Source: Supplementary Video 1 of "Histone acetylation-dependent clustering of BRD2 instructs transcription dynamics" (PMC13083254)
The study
The authors work in mouse embryonic stem cells and ask how histone acetylation and the bromodomain (BET) protein BRD2, which binds acetylated chromatin, take part in transcription by RNA polymerase II. They use rapid protein degradation, genomics and live-cell microscopy.

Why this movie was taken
It is part of the experiments on BRD2 when polymerase is kept from leaving its paused position near promoters. BRD2 is tagged with mEGFP at its C terminus at its own gene, so green shows BRD2, a nuclear protein. The living cells are treated with flavopiridol, a pTEFb inhibitor that blocks pause release (10 µM in the methods). One panel, one colour, fluorescence only. The file has 144 frames but only about 20 distinct images, so many frames are repeats. No clock is printed; the frame interval, the total time and the time since the drug was added are not stated. It is not stated whether any frame precedes the drug. The scale bar at bottom right has no printed length.

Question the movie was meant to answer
How is BRD2 distributed in the nucleus of living cells under flavopiridol, and does that distribution change over time?

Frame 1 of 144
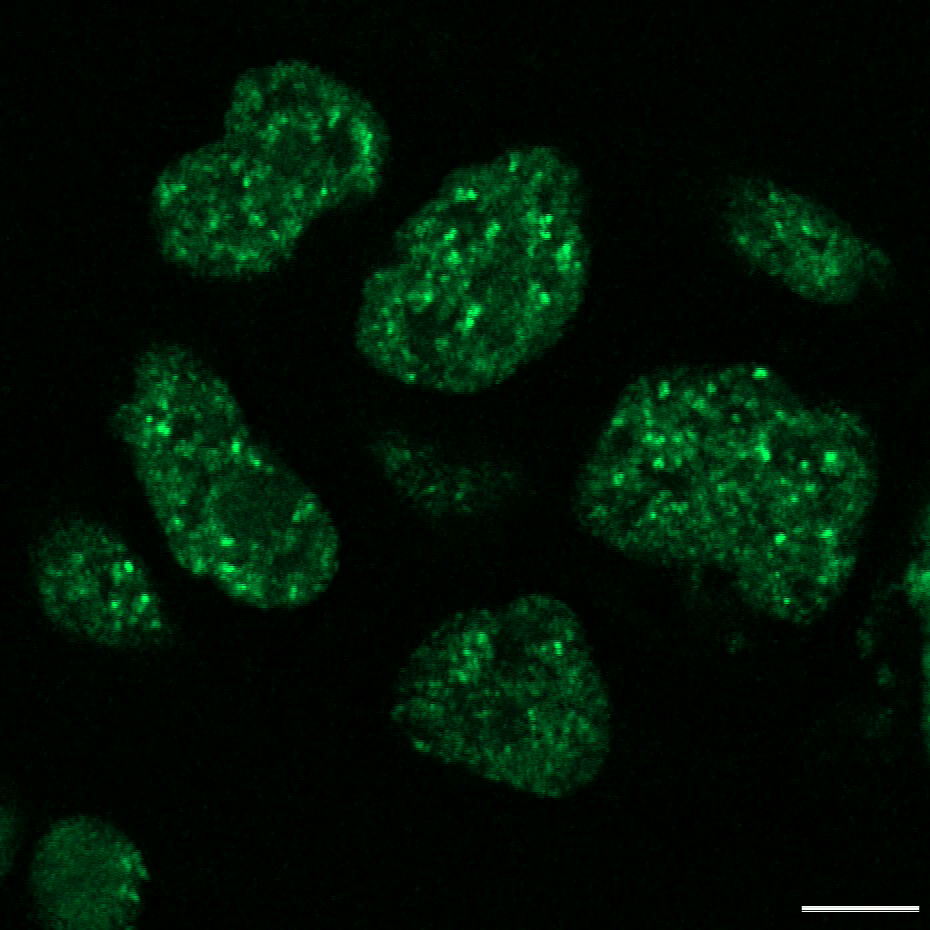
These mouse embryonic stem cells carry mEGFP on BRD2 at its own gene, so the signal reports where BRD2 sits at its native expression. BRD2 uses two bromodomains to bind acetylated histone tails, especially at active promoters and enhancers, and exchanges between chromatin and a freely diffusing pool. At many genes, RNA polymerase II starts transcribing and pauses a few dozen bases downstream, until pTEFb phosphorylates the polymerase and its pausing factors and lets it go. Flavopiridol blocks that step, so the experiment asks whether BRD2's arrangement depends on polymerase leaving the pause.

Here BRD2 is confined to interphase nuclei and is already uneven: numerous small foci, brighter in some nuclei than others, stand out from a finer, granular background. The foci are probably local concentrations of BRD2 on acetylated, gene-rich chromatin, though this label alone cannot show which genes they contain or whether they are condensates. BRD2 is sparser in rounded interior areas, such as the large one in the elongated nucleus, which are probably nucleoli. The faint central nucleus is probably grazed by the focal plane rather than poor in BRD2. Because drug timing is unstated, this frame cannot serve as an untreated baseline.

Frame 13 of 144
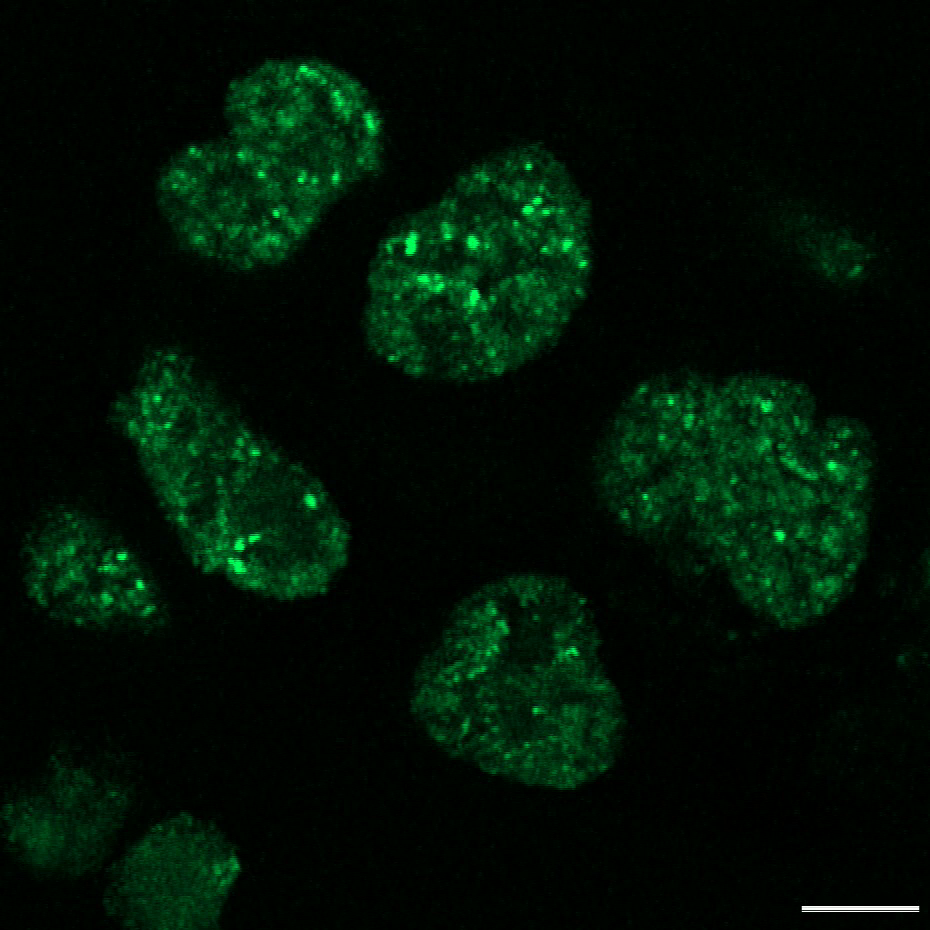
BRD2 stays concentrated in foci over this interval, but it shows no consistent shift across the cells. In the oval nucleus some foci now look more compact and stand out more sharply, whereas the large lobed nucleus shows fewer prominent ones. That mixed result could reflect early redistribution, or nuclei moving so that different chromatin enters the optical section. The central nucleus has left the plane, supporting the earlier view that it was only grazed, and the upper-right nucleus is fading in the same way.

A few foci seem to keep their places, including two in the lobed nucleus and a pair in the small nucleus at left. These are probably chromatin-anchored sites that persist while individual BRD2 molecules bind and leave, although this movie cannot measure that exchange. BRD2 remains nuclear throughout, so any effect of blocked pause release is not a wholesale loss from the nucleus. The rounded nuclei at lower left shift position and remain comparatively diffuse, showing cell-to-cell variation or a different focal depth.

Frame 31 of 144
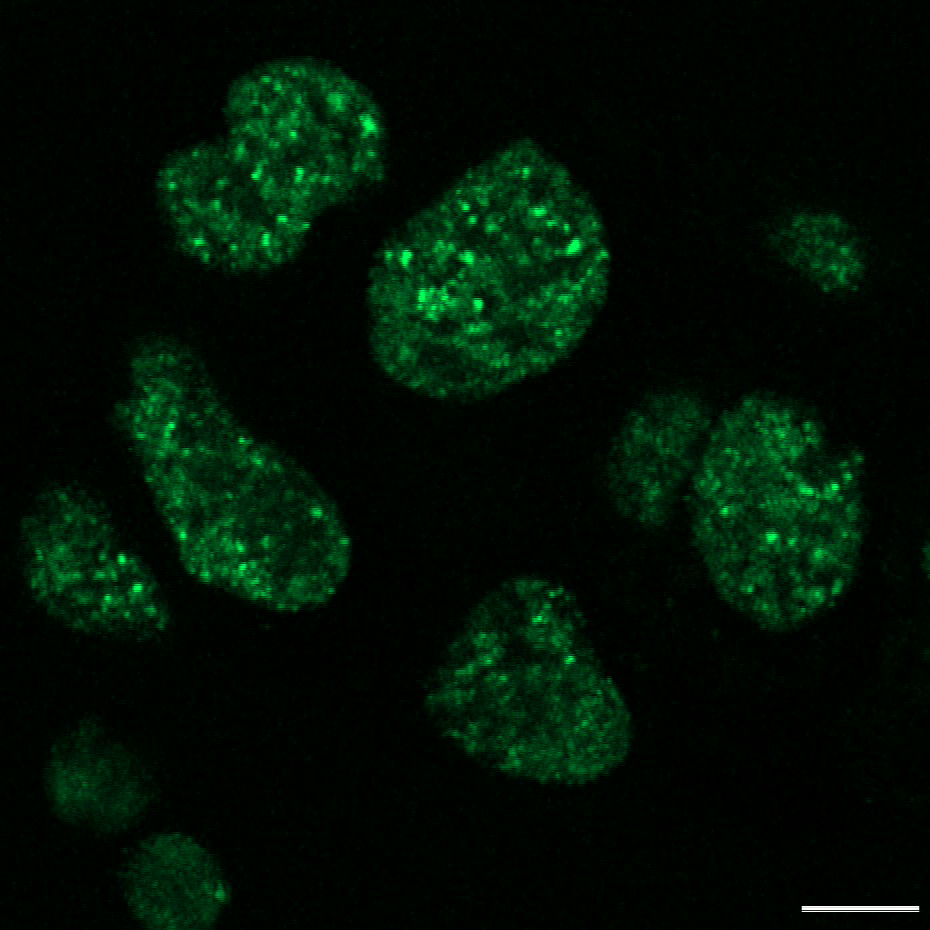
BRD2 remains gathered in foci on interphase chromatin, and its fine arrangement still changes differently from cell to cell. Foci are more numerous and crisper in the upper bilobed nucleus and stay prominent in the oval one, while the elongated nucleus loses its bright cluster beside the presumed nucleolus and keeps mostly small foci. Blocked pause release has therefore not visibly dissolved BRD2 foci in general, though single optical sections cannot separate local redistribution from chromatin moving through the plane.

The large lobed nucleus now appears as two profiles, the smaller one fainter. Neither shows condensed chromosomes, so this is not mitosis; it is probably two abutting nuclei, or lobes whose connection left the plane. One bright focus persists in the larger profile, consistent with a chromatin-anchored site.

The BRD2-poor area in the elongated nucleus is less distinct. In RPE1 cells, 10 µM flavopiridol disperses nucleoli within 2–3 hours (PMC10723795), but a focal shift would look similar here. The upper-right nucleus has regained part of its area and signal, which suggests focal movement rather than BRD2 loss behind its earlier fading.

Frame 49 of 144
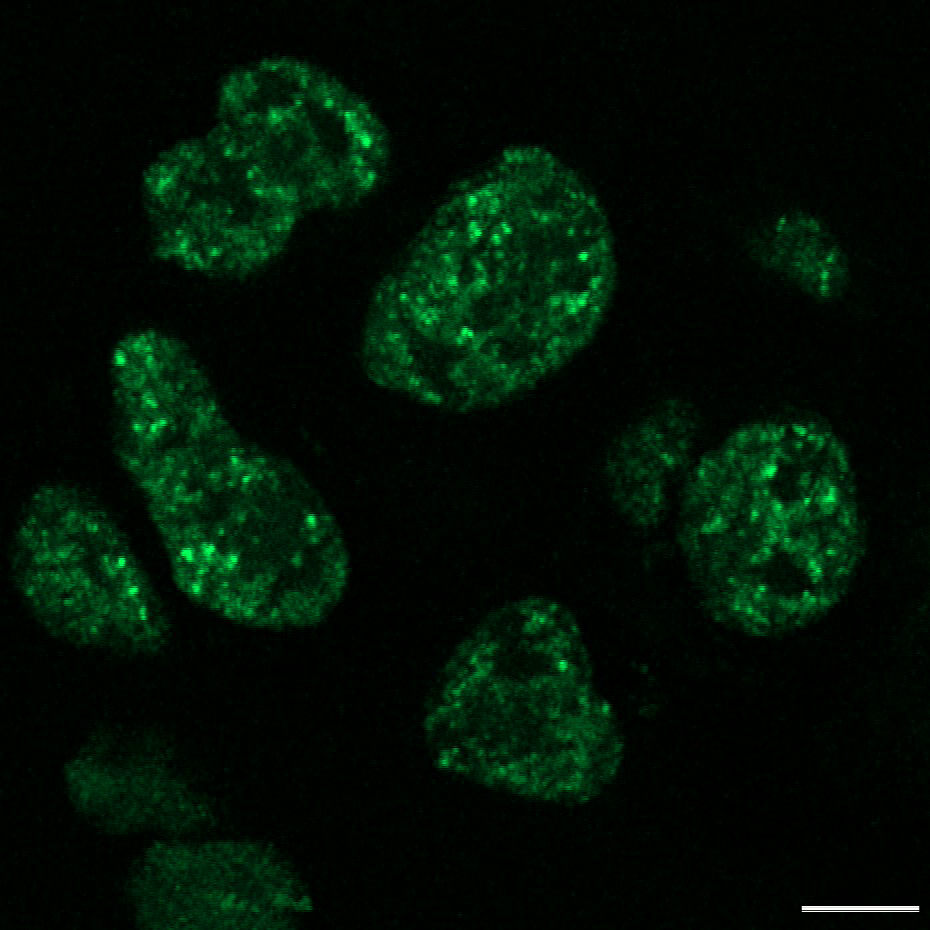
BRD2 is sorting into more contrasted territories: in several nuclei, chromatin rich in BRD2 now borders clearer BRD2-poor areas. Two such areas open in the larger right-hand nucleus, with bright BRD2 clustered between them, and others sharpen in the bilobed and lower nuclei. They are probably nucleoli or other chromatin-poor compartments. Blocked transcription could be reorganising chromatin around them, but a shared drift in focus could expose the same structures.

The elongated nucleus regains a bright cluster beside its presumed nucleolus, built up gradually, while one focus on the opposite side of that area persists throughout. The earlier loss of its cluster and blurring of its nucleolus were therefore probably focal or reversible, which weakens the suggestion of nucleolar disruption there.

The response is not uniform. The bilobed nucleus keeps the bright chromatin on its rim, present since the start, while BRD2-poor space roughly doubles, from about 5% to 11% of its interior; the oval nucleus instead breaks a bright cluster into scattered foci with little change in BRD2-poor area. The mobile lower-left nuclei stay diffuse. BRD2 remains nuclear.

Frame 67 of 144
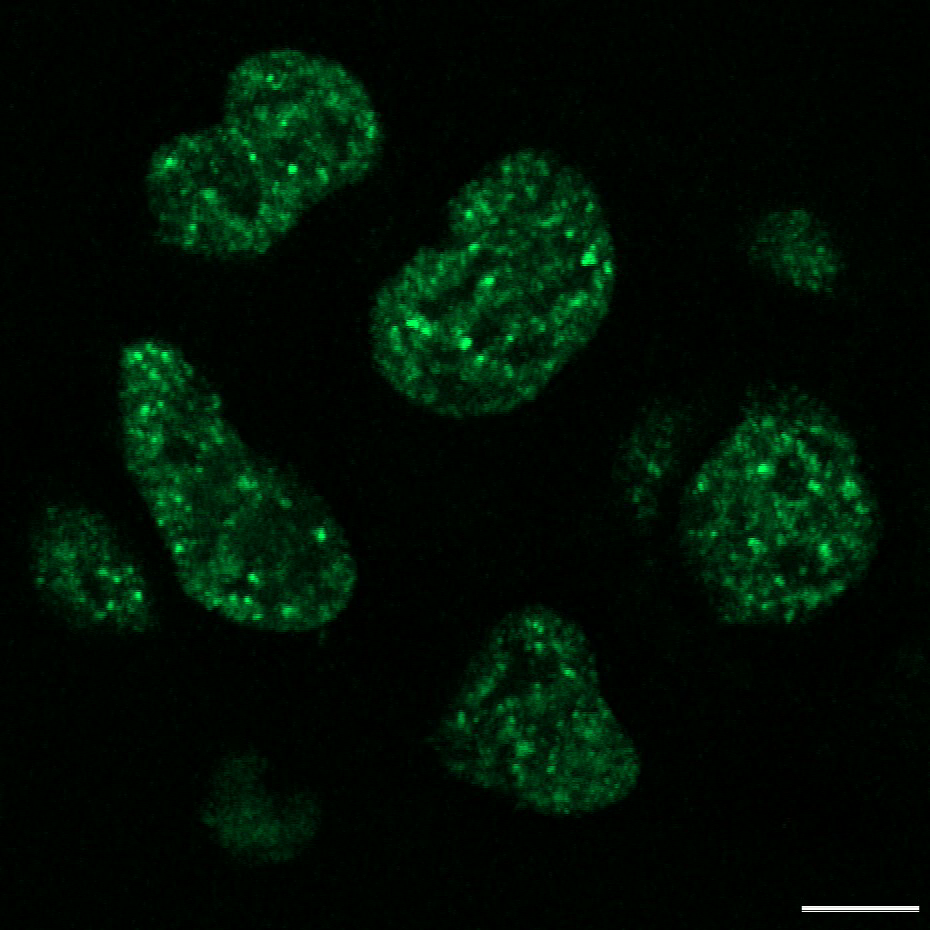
BRD2's sorting into contrasted territories eases in some nuclei but does not fully reverse. In the larger right-hand nucleus, scattered foci replace the bright central cluster, yet the two BRD2-poor areas remain recognisable, smaller and less open. The bilobed nucleus regains a few crisp interior foci and its rim chromatin dims, while BRD2-poor space still takes up about twice the share it did before the sorting. Part of the change was probably focal. BRD2 may also be regrouping on chromatin while pause release is blocked, but foci have come and gone before, so this is not yet a trend.

The elongated nucleus again loses the cluster beside its presumed nucleolus, while the focus opposite persists, the strongest sign here of a stable, chromatin-anchored site.

The oval nucleus becomes indented on one flank and stays so, with its foci rearranged. Cytoskeletal forces may be deforming it, or it may have rotated or tilted. The lower-left nuclei keep moving and one leaves view; the other stays faint and diffuse.

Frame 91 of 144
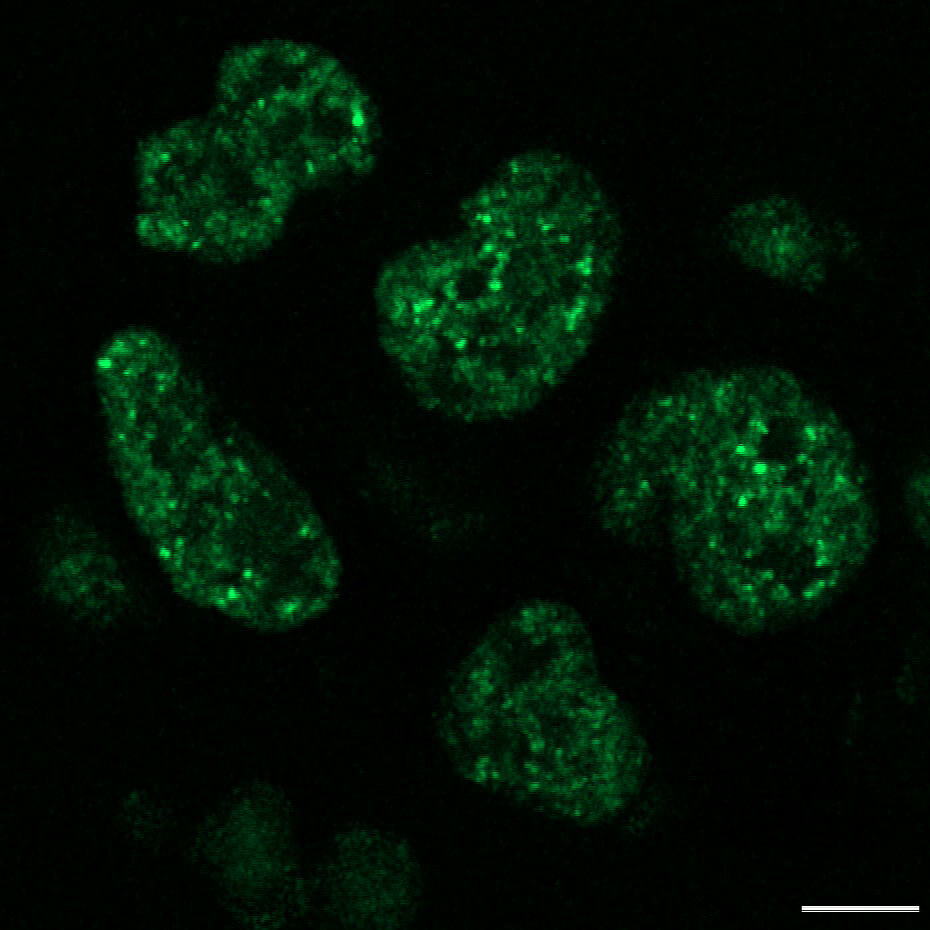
BRD2 still occupies foci while pause release is blocked, but the brightest foci stand out less from the granular background in the lower nucleus and, more slightly, in the elongated one. Elsewhere BRD2 is brightest beside BRD2-poor areas: foci border a rounded, presumably nucleolar area near the oval nucleus's deepening indentation, and others flank a similar area in the right-hand nucleus. With opposite tendencies in different cells, this still does not amount to a shared redistribution.

The bilobed nucleus's rim chromatin, weak at the start of the interval, brightens again partway through and persists. The same stretch of rim was bright in most earlier views, and it returns together with the BRD2-poor area beside it. A fixed BRD2-rich site moving back into focus is therefore more likely than fresh accumulation. The elongated nucleus's supposedly stable focus becomes indistinct, then only weakly visible, weakening my case for fixed occupancy there.

The right-hand profiles progressively rejoin above a cleft, without condensed chromosomes. I now favour one lobed nucleus over two abutting nuclei. The small left nucleus blurs as its paired foci vanish, so focus could explain that loss.

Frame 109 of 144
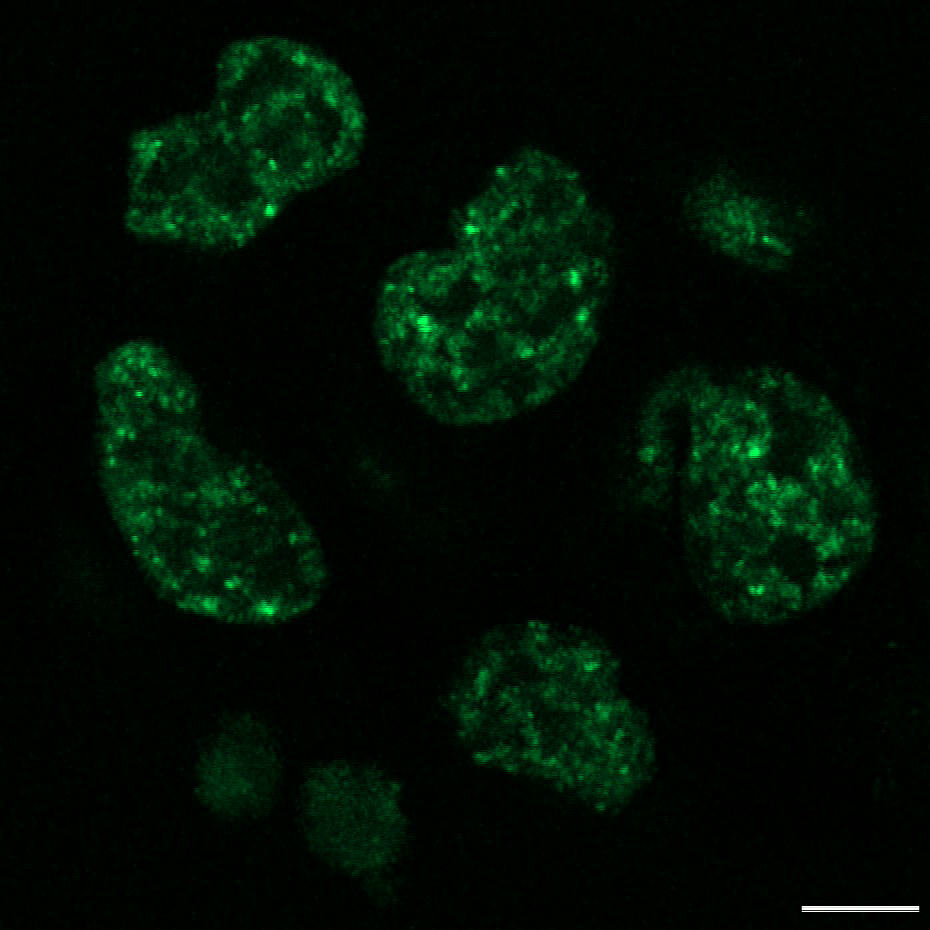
BRD2-rich chromatin again clusters around clearer BRD2-poor areas, most strongly in the right-hand nucleus, where bright foci give way to broader patches between two open areas by the end. The oval nucleus also shows several such areas. This resembles the sorting that eased earlier, so chromatin reorganisation under blocked pause release remains possible but unproven; changing nuclear shape and focus could produce it too.

Total BRD2 signal has meanwhile dropped slowly in all five large nuclei, by about 12–25% since the start. Photobleaching is the simplest reading of so even a decline, though some loss of BRD2 protein cannot be excluded. Foci have not faded preferentially.

The right-hand nucleus's cleft deepens into a narrow slit, leaving its thin side lobe joined at one end, which fits a folded nucleus. The lower nucleus's upper lobe narrows and then leaves the section, and the elongated nucleus bends. Cytoskeletal forces may drive these changes.

The bilobed nucleus's rim focus persists most of the interval, then disappears, as before, fitting a site that leaves the plane. The two rounded lower-left nuclei gain clearer outlines yet remain nearly uniform, so those cells may be in a different state, perhaps unhealthy.

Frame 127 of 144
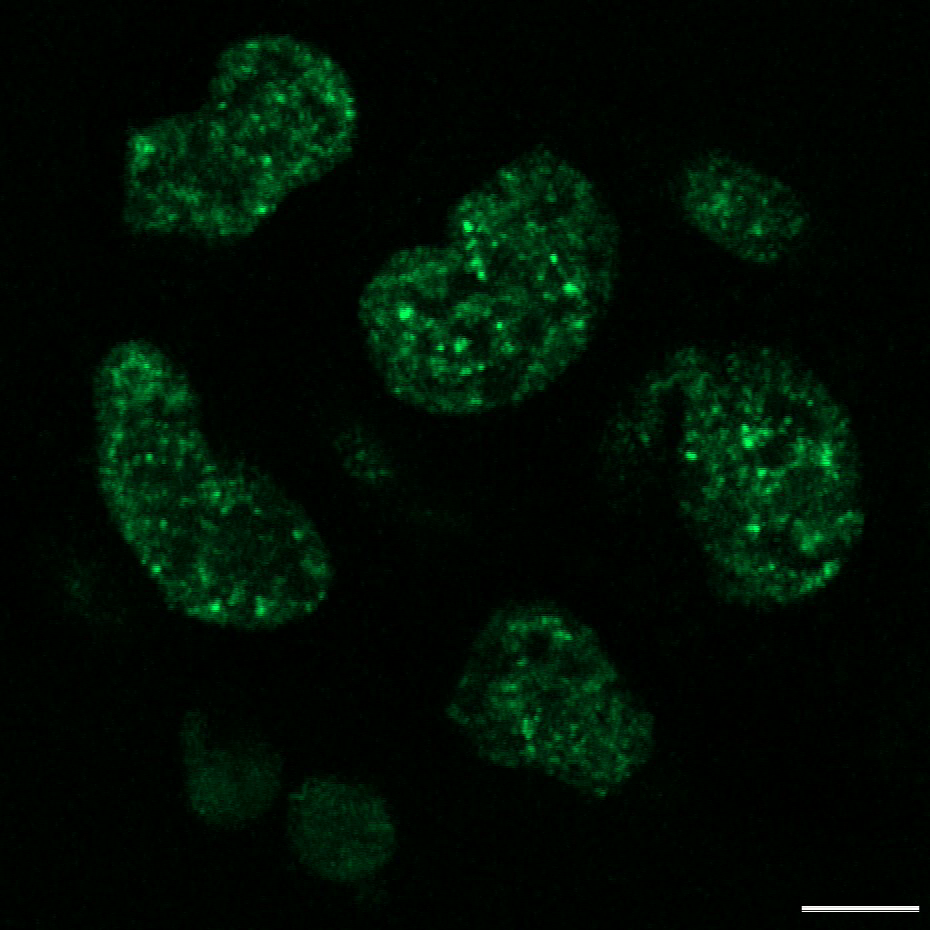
BRD2 shifts back from broad patches to discrete foci in the right-hand nucleus, as its two open areas become smaller or less distinct. In the bilobed nucleus, small foci appear across areas that were BRD2-poor. The sorting I described last time has eased again, which argues that nuclei deforming and turning through the optical section contribute much of it. The easing is only partial, however: in both nuclei BRD2 remains more unevenly spread, with more BRD2-poor space, than at the start, so a slower response to blocked pause release is not excluded. The lower nucleus goes the other way, exposing a small BRD2-poor area in its upper part.

Some sites outlast this turnover: a focus on the bilobed nucleus's lower margin, separate from the rim site lost earlier, and bright foci at the elongated nucleus's lower end remain, consistent with chromatin-anchored BRD2. In the oval nucleus, compact foci again line the indentation, while the right-hand nucleus's side lobe thins to a speckled trace.

The two rounded lower-left bodies stay nearly uniform, each with a faint projection. They may be dying cells, with BRD2 off chromatin or autofluorescence contributing, so they are poor evidence about BRD2's normal distribution.

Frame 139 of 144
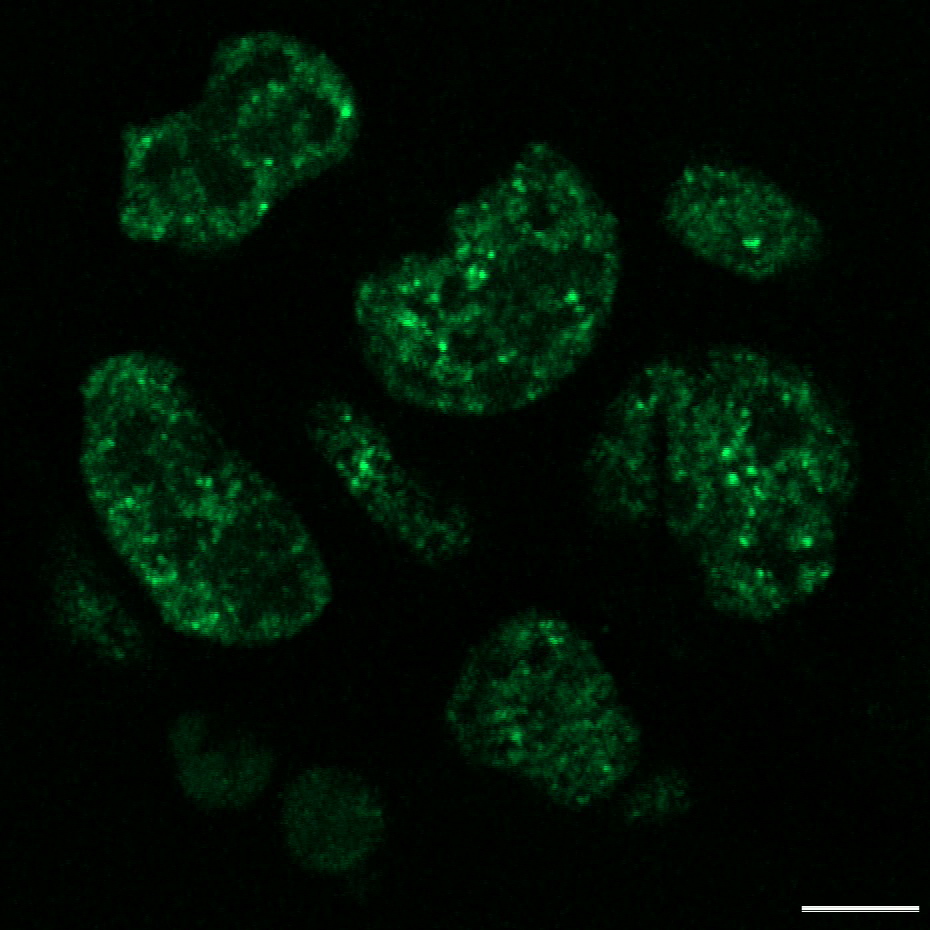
BRD2 stays concentrated in chromatin foci while the optical section appears to move through the colony. The central nucleus returns stepwise as a long profile with bright foci, the small left nucleus reappears beside the elongated one, and the right-hand nucleus's side lobe broadens. Several nuclei gaining area together points to a shared focal shift rather than BRD2 synthesis or recruitment.

Over the same interval, BRD2-poor areas, probably nucleoli, reopen in the bilobed nucleus and a broad one appears in the oval nucleus, so focus could explain this renewed sorting. Focus is a weaker account of the whole recording: despite the ups and downs, BRD2 has become more unevenly spread, relative to each nucleus's own brightness, in the bilobed, oval, elongated and right-hand nuclei, though scarcely in the lower one. Slow chromatin reorganisation under blocked pause release is possible, but a gradual drift in depth is not excluded.

The upper-right nucleus's bright focus strengthens step by step as its profile enlarges, so it is probably a site entering the plane. Foci along the oval nucleus's indentation and near its opposite side persist, consistent with chromatin-anchored BRD2. The elongated nucleus loses its bend, so that deformation was reversible or depth-dependent. The rounded lower-left bodies remain diffuse, again suggesting a different cell state.

